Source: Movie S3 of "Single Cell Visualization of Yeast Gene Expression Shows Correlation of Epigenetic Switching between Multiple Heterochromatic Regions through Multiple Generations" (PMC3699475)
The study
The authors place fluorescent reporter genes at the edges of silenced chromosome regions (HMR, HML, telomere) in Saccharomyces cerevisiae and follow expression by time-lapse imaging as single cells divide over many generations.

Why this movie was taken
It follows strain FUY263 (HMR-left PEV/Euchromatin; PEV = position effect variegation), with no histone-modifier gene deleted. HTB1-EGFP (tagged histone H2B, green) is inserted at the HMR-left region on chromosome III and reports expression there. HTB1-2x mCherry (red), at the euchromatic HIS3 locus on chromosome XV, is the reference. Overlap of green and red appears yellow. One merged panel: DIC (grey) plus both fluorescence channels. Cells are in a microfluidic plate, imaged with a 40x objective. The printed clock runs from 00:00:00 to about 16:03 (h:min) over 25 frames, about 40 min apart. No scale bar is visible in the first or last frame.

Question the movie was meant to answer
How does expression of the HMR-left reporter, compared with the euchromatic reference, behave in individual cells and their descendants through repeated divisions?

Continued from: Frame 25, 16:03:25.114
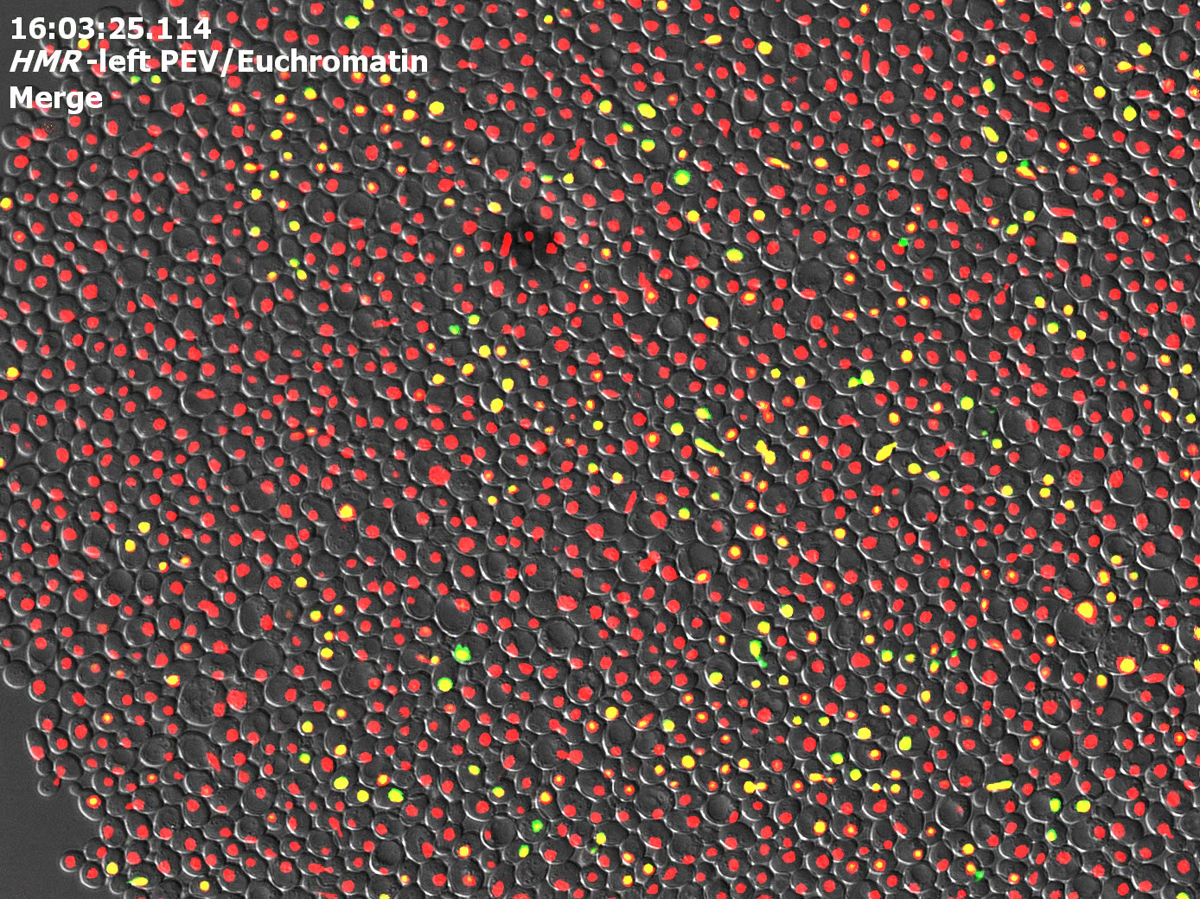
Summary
In budding yeast, Sir proteins recruited at HMR can spread into neighbouring chromatin and silence genes (PMC8830885). At the domain's edge this is uncertain, so identical cells can differ. Tagged H2B is stable, so EGFP reports recent history as well as current transcription.

Both founders began EGFP-positive (00:00); the right one budded first and shared its tagged chromatin with a daughter by 01:20. By 04:00 one branch made mCherry-H2B with almost no EGFP while its mother kept both. At 06:01, with about 28 nuclei, only three were EGFP-rich. Silencing had probably taken hold in several lineages, although the loss was steeper than dilution alone allows, so focus or a display cut-off exaggerates it. By 08:01 EGFP-rich nuclei had risen to about a quarter, more than the colony's growth explains, suggesting reactivation. From 10:42 a mosaic persisted: EGFP-rich nuclei stayed near a tenth of those in view (about 8 to 14%) while the silenced majority multiplied around them. Many EGFP-rich groups gained members without losing EGFP share. New EGFP-rich groups probably arose on the silenced left flank at 14:02, 14:43 and 15:23. The colony doubled roughly every 80 to 90 minutes and overran the view, so final proportions are uncertain.

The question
The movie answers this partly. Individual cells clearly vary in HMR-left output while the euchromatic reference stays strong in most nuclei, so the difference is mainly local (06:01, 11:22, 16:03). The companion strain with both reporters in euchromatin supports this: about 85 to 100% of its nuclei stay EGFP-rich throughout. Clusters of like cells that grow over successive frames support inheritance of both states through several divisions (11:22 to 14:02 and on to 16:03); in one, a pair became four with over a third more EGFP in total, so synthesis continued (12:02 to 12:42). Loss of EGFP from EGFP-positive founders (00:00 to 06:01) and its later appearance among mCherry-dominant cells (08:01, 14:02, 15:23) suggest reversible switching. Pedigrees cannot be followed securely at 40-minute intervals, and stable histone, focus and clipped display levels blur the timing of switches, so switching rates are not measurable here. Sir dependence comes from other work.

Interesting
1. Both founders were EGFP-positive, yet most descendants were EGFP-poor or intermediate by 06:01, and the EGFP-rich share later settled near a tenth. The founders may have been a chance draw or picked for showing both reporters, or the culture before loading may have favoured expression. Low confidence; test many founders from different growth phases, with a short-lived reporter.

2. Many nuclei are intermediate, not simply on or off: about two fifths at 06:01, a fifth at 11:22 and an eighth at 16:03. They could be diluting old EGFP-H2B, transcribing weakly or reactivating; in other work, silencing at HMR is established gradually over several cycles (PMC7398696). I am confident that they exist, but not of their cause or exact share, since faint EGFP may be hidden. A destabilised reporter, raw images, or live RNA imaging at few-minute intervals would separate these.

3. A few nuclei show more EGFP than mCherry (several at 14:02 and 16:03). They are not a reliable sign of fresh HMR-left activity, because the strain with both reporters in euchromatin shows many more of them. Slower mCherry maturation (in other yeast work, mCherry but not GFP had a still-maturing fraction, PMC5802385), variable output from HIS3, or focus could explain them. Some EGFP specks, such as one at the upper right at 11:22, lie beside cells that have their own mCherry nucleus, so they are not nuclear and are probably autofluorescence. Moderate confidence; swap the fluorophores, add a viability dye and take focal stacks.

